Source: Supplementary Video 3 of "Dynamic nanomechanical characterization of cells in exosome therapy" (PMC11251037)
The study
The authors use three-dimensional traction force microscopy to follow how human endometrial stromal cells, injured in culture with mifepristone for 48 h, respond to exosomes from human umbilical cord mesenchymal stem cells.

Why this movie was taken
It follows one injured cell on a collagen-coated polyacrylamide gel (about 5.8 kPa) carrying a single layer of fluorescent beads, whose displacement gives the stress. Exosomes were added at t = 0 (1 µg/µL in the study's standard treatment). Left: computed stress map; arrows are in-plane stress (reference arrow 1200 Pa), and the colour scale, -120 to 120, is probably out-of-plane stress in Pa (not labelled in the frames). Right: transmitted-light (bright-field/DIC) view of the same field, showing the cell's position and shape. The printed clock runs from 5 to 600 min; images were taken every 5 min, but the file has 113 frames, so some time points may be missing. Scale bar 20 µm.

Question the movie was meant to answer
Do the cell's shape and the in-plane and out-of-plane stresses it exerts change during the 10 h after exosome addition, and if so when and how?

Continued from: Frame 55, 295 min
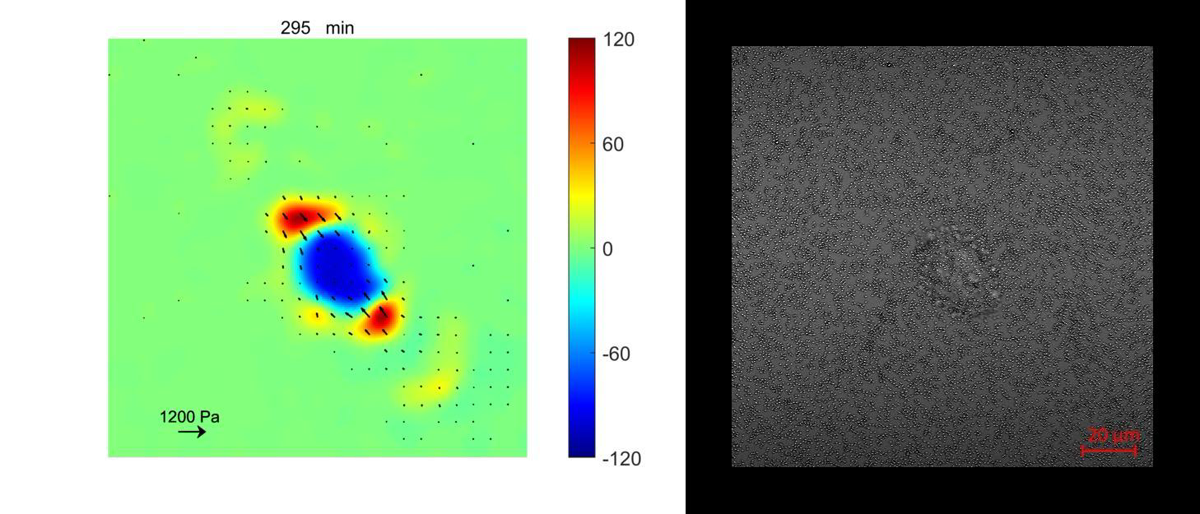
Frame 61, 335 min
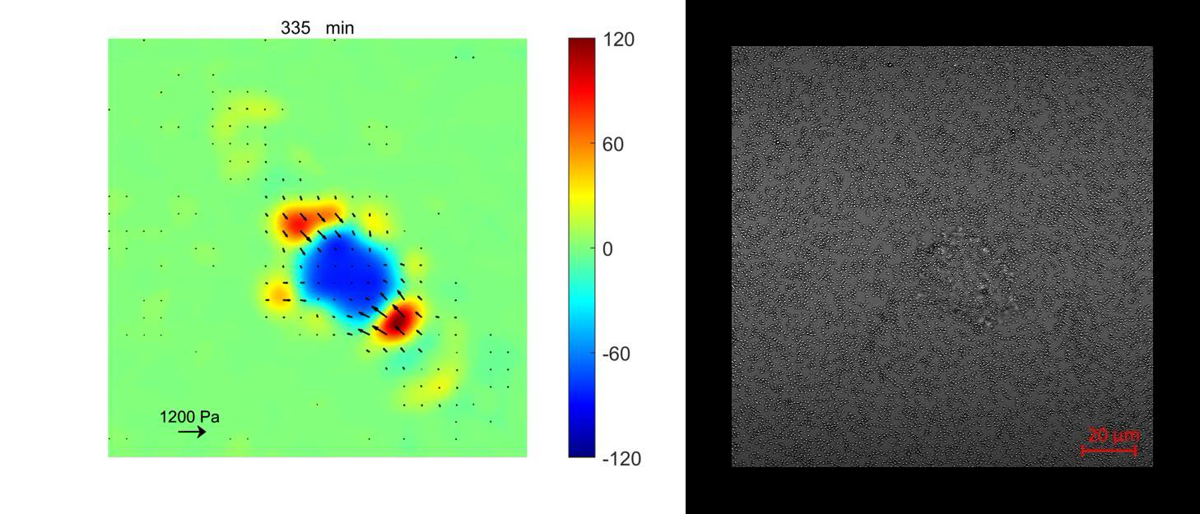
The rounded cell begins to respread, first easing its load and then rebuilding grip around a wider base. It holds its two anchors until 305 min. By 315 min downward stress beneath the body has eased from about −105 to −78, and lower-pole lift has fallen from above +100 to about +65 at a site about 5 µm away. The body then covers more gel and looks flatter, with a less distinct margin. Cortical tension probably fell, letting the body flatten over more substrate.

By 335 min the lower pole has reloaded to near +120 at its new site, about 6 µm from its 295 min position, and its inward arrows have lengthened by about half. The poles end roughly 3 to 4 µm farther apart, while the bead layer has moved well under 1 µm, so drift cannot explain the shift. Downward stress recovers only to about −90, over a broader area. Small grips appear on both flanks while the lower side spot fades, suggesting new adhesions under protrusions.

Renewed adhesion argues against progressive detachment. Recovery, possibly exosome-assisted, is plausible, but spontaneous respreading remains equally possible.

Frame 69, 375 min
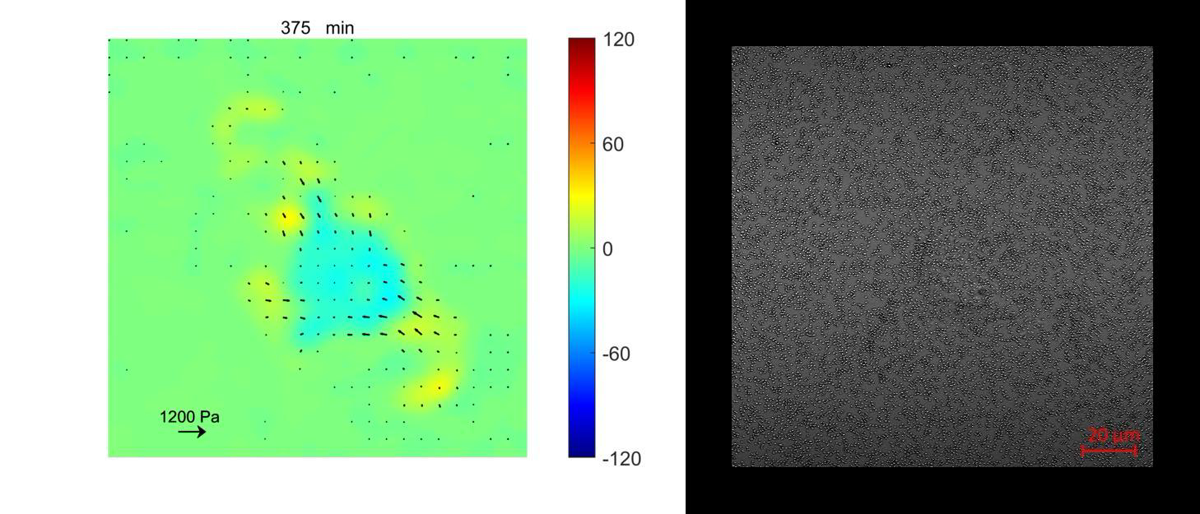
The cell now flattens in earnest, shedding most of its vertical load as it spreads. The respreading I described at 335 min was only partial: until 355 min the body stays oval and knobbly, with downward stress near −90 and both poles loaded. Downward stress then eases to about −65 at 360, −40 at 370 and −25 by 375 min, while main-pole lift falls from roughly +95 and +115 to about +40 or less.

As the load falls, the pressed footprint widens and becomes angular, and an arm extends about 12 µm toward the upper end, with a weak grip beyond it. The knobs fade and the body almost vanishes in transmitted light, as expected of a thin cell. In-plane arrows shorten but spread along the margin, still pointing inward. Lower cortical tension has probably let actin-driven protrusions advance and share load among new adhesions.

Detachment would not explain this expanding, still-pulling footprint, and no division is visible. Recovery looks likelier, but exosome causation remains untested.

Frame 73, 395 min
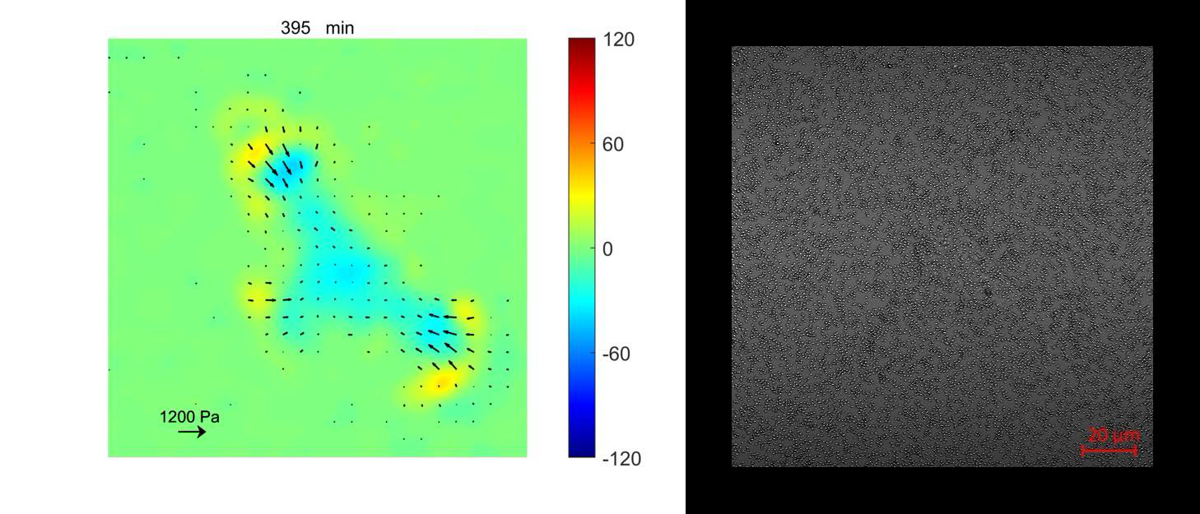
The cell re-elongates and resumes pulling through its ends, now from a flat body. By 380 min its upper arm has advanced roughly 14 µm, and by 385 min a second arm reaches a similar distance from the lower end. Both tips then stay nearly in place while their inward arrows lengthen, from about a third of the reference at 380 min to between half and two-thirds, so new integrin adhesions are probably being loaded by actomyosin rather than merely extended.

Each tip lifts the gel outside (about +35) and presses it just behind (about −30 to −45), as expected when tension tilts an adhesion zone. The centre presses at only about −35, so vertical load has moved from the body to the anchorages. A weaker side grip gives the footprint a third corner.

The lower arm returns to the old outer remnant and adds load there, while the upper one reaches the inner edge of its own. Dividing cells respread along retraction fibres into their former footprint (PMC7614879), and detaching interphase cells also leave such fibres (PMC10165398), so they may have guided these arms. However, the lower remnant had kept almost the same weak lift, with hardly any in-plane pull, while no cell lay over it. That suits residual gel deformation at least as well, and the arms may simply follow adhesive ligand. The case for recovery is stronger, but not for an exosome cause.

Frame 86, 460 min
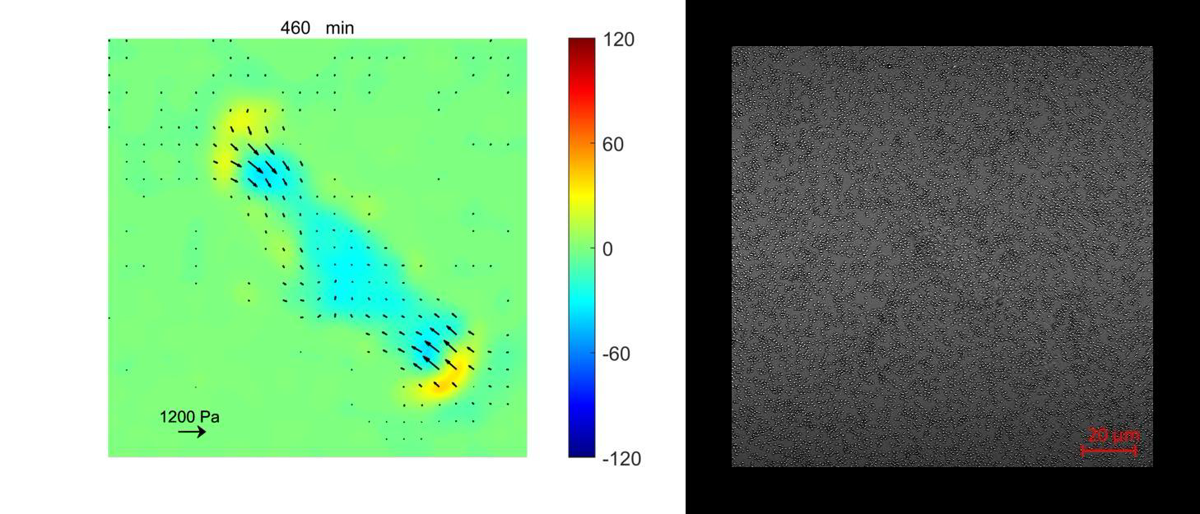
The cell consolidates its respread shape into a stable bipolar dipole, concentrating its grip along one axis. The side grip at its third corner fades from about +20 to near background, and the footprint narrows from a triangle toward a broad spindle. At the lower end, two separate lifting spots join into one crescent by 415 min, while inward arrows swing toward the long axis. Actin bundles are probably aligning between the two end adhesions as side adhesions disassemble or unload.

Both tips now pull harder than at 395 min, with the strongest arrows usually at about 0.7 to 0.8 of the reference, and their pressed patches end about 6 µm farther apart. Upper lift peaks near +45 at 415 min, then fluctuates and spreads into an arc near +25 without slipping. Strong in-plane pull with such modest lift is the reverse of the rounded state, as expected of a flat cell tensed between distant anchors. The centre stays at about −30 to −40, with the body still barely visible.

A small central lifting spot appears intermittently at one place without matching in-plane pull, so it is probably a bead-tracking error. Sustained spreading supports recovery, not its cause.

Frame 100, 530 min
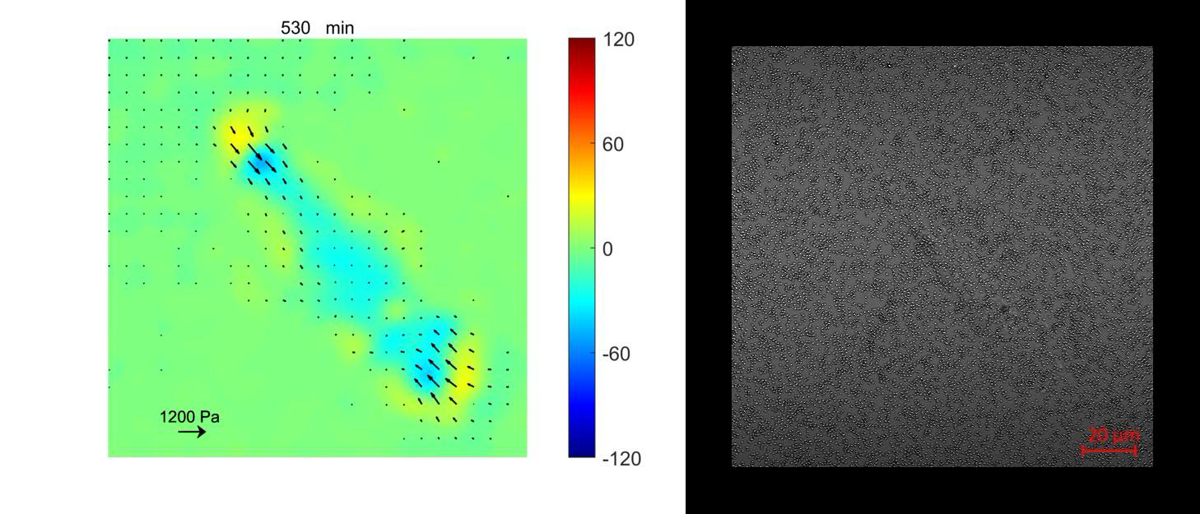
The cell keeps its stable dipole until about 505 min, then remodels its lower end into a broader foot. By 520 min the single lifting crescent there has split into two weaker spots, and by 530 min they form a wide, weak arc, with peak lift down from about +45 to just above +25. The pressed patch behind it widens and its focus moves roughly 6-8 µm outward, while its inward arrows shorten from about 0.8 to 0.6 of the reference and spread over a larger area. The tip has probably protruded as a fan, dividing the load among new integrin adhesions rather than slipping.

The upper anchorage moves only about 3 µm but narrows, pressing harder at a small focus (about −50) while its pull stays near three-quarters of the reference. The two ends change in different ways, so drift cannot explain this. The asymmetry could be early front-rear polarity, but the cell shows no clear net migration.

The body narrows and becomes faintly visible, still pressing at only about −30, so the cell is not rounding again. Sustained adhesion and new protrusion fit recovery without identifying its cause.

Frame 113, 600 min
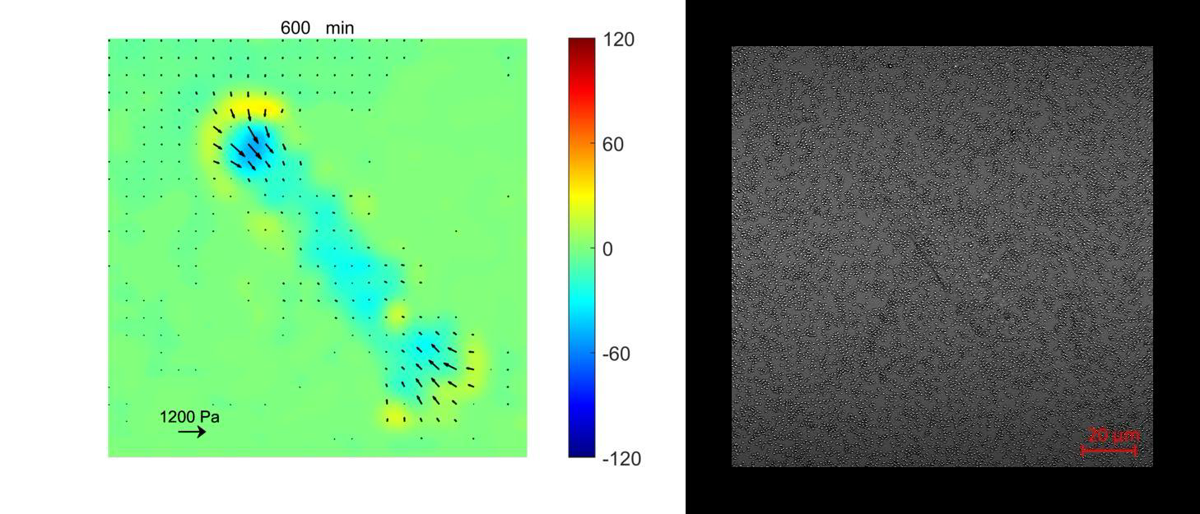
The cell stays spread and ends the recording shifting load from its lower foot to a widening upper foot. At the lower end, inward arrows turn to converge from several sides by 555-570 min, as expected of a fan pulling from its whole rim. From 580 min they shorten to about half the reference, and the rim's lift falls from about +25 to +15 without moving inward. Some adhesions there have probably unloaded without the tip retracting.

Meanwhile the upper lifting spot grows into an arc around the tip, and the pressed patch behind it enlarges (about −50) and moves roughly 5 µm outward. Its strongest arrows hold near 0.7 of the reference. The upper tip has probably fanned out onto new integrin adhesions, so my suggestion of polarity toward the lower end now looks weak.

The body remains narrow, pressing at only about −30. Over 10 h the cell shortened and rounded, with vertical stress peaking before and during rounding, then respread to a dipole. Its vertical stress is now somewhat below that at 5 min, whereas in-plane pull is spread over larger feet and is stronger at the upper end. This looks like recovery of spreading and pull after a transient rounding, but without an untreated cell it cannot be credited to exosomes.

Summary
The endometrial stromal cell pulls on the gel through actomyosin, probably anchored by integrin adhesions at its ends. In-plane arrows converge along its axis, while the putative out-of-plane stress is positive at the tips and negative beneath the body, read here as lift and downward pressure, the pattern reported for other crawling cells (PMC3762859).

At 5 min the cell is a bipolar spindle with tip lift near +50 and body stress near −40. It remodels its end adhesions until about 135 min, pulls harder by 145 min, then shortens through repeated load-and-slip events (150-220 min). From 230 min it becomes a knobbly oval, and from 240 until about 305 min it holds lift near or above +100 while pressing at about −85 to −120. After a partial respread at 315-335 min, it flattens at 360-375 min as body stress falls to about −25. It extends arms by 380-385 min, pulls as a dipole again by 395 min, and ends at 600 min spread, with broader feet. Lower cortical tension and new protrusive adhesions probably drove this respreading.

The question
Yes: shape and both stresses change, but the movie answers only partly. The spindle at 5 min is shorter and more loaded by 160 min, an oval at 280 min, flat and angular at 375 min, and elongated again at 600 min. Out-of-plane stress more than doubles during rounding, collapses with flattening, and ends somewhat below its start. In-plane stress follows a different course: its strongest arrows rise from about 0.5-0.6 of the reference to 0.8 at 145 and 195 min, fall to about 0.4 at 220-230 min and stay mostly low while the cell is round, reach a minimum near a third at 380 min, and recover to 0.7-0.8 by 405-460 min. At 600 min the pull is spread over more of the gel than at 5 min. Adhesion slip, cortical tension and respreading probably explain how, but no molecule is labelled. One cell, without pre-treatment or untreated controls, cannot show that exosomes caused the changes. The study's other treated-cell stress movie shows no rounding over 5 h, so rounding is not an obligatory response, yet its actin movie shows other treated cells rounding briefly and respreading.

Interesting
1. The cell loads its anchorages, then slips (150, 200, 215 and 220 min), at shortening intervals. In-plane pull peaks just before the first two slips, so rising tension may be exceeding adhesion strength; in HeLa cells, raising contractility is enough to drive detachment (PMC10165398). I am fairly sure of the slips, unsure of the cause. Image paxillin and myosin II during traction, with graded myosin inhibition.

2. Weak outer remnants persist after retraction, and the new arms return to or near them (380-395 min). Retraction fibres may preserve a map for respreading, as after mitosis (PMC7614879). I am unsure: the lower remnant keeps nearly constant lift without in-plane pull for over 3 h, which residual gel deformation would explain as well. Label membrane and integrins, then cut the fibres by laser.

3. While the cell rounds, vertical stress rises as in-plane pull falls to about half its peak, and it then respreads without visible division. This could be reversible injury blebbing or mitosis without completed division. The inward slip of its anchors resembles interphase rounding in HeLa cells more than mitosis, where fibre tips stay in place (PMC10165398), and at 600 min the two feet still pull toward each other as one mechanical unit. The stress pattern is clear, the cause very uncertain. Track DNA, membrane and caspase activity in treated and untreated cells.

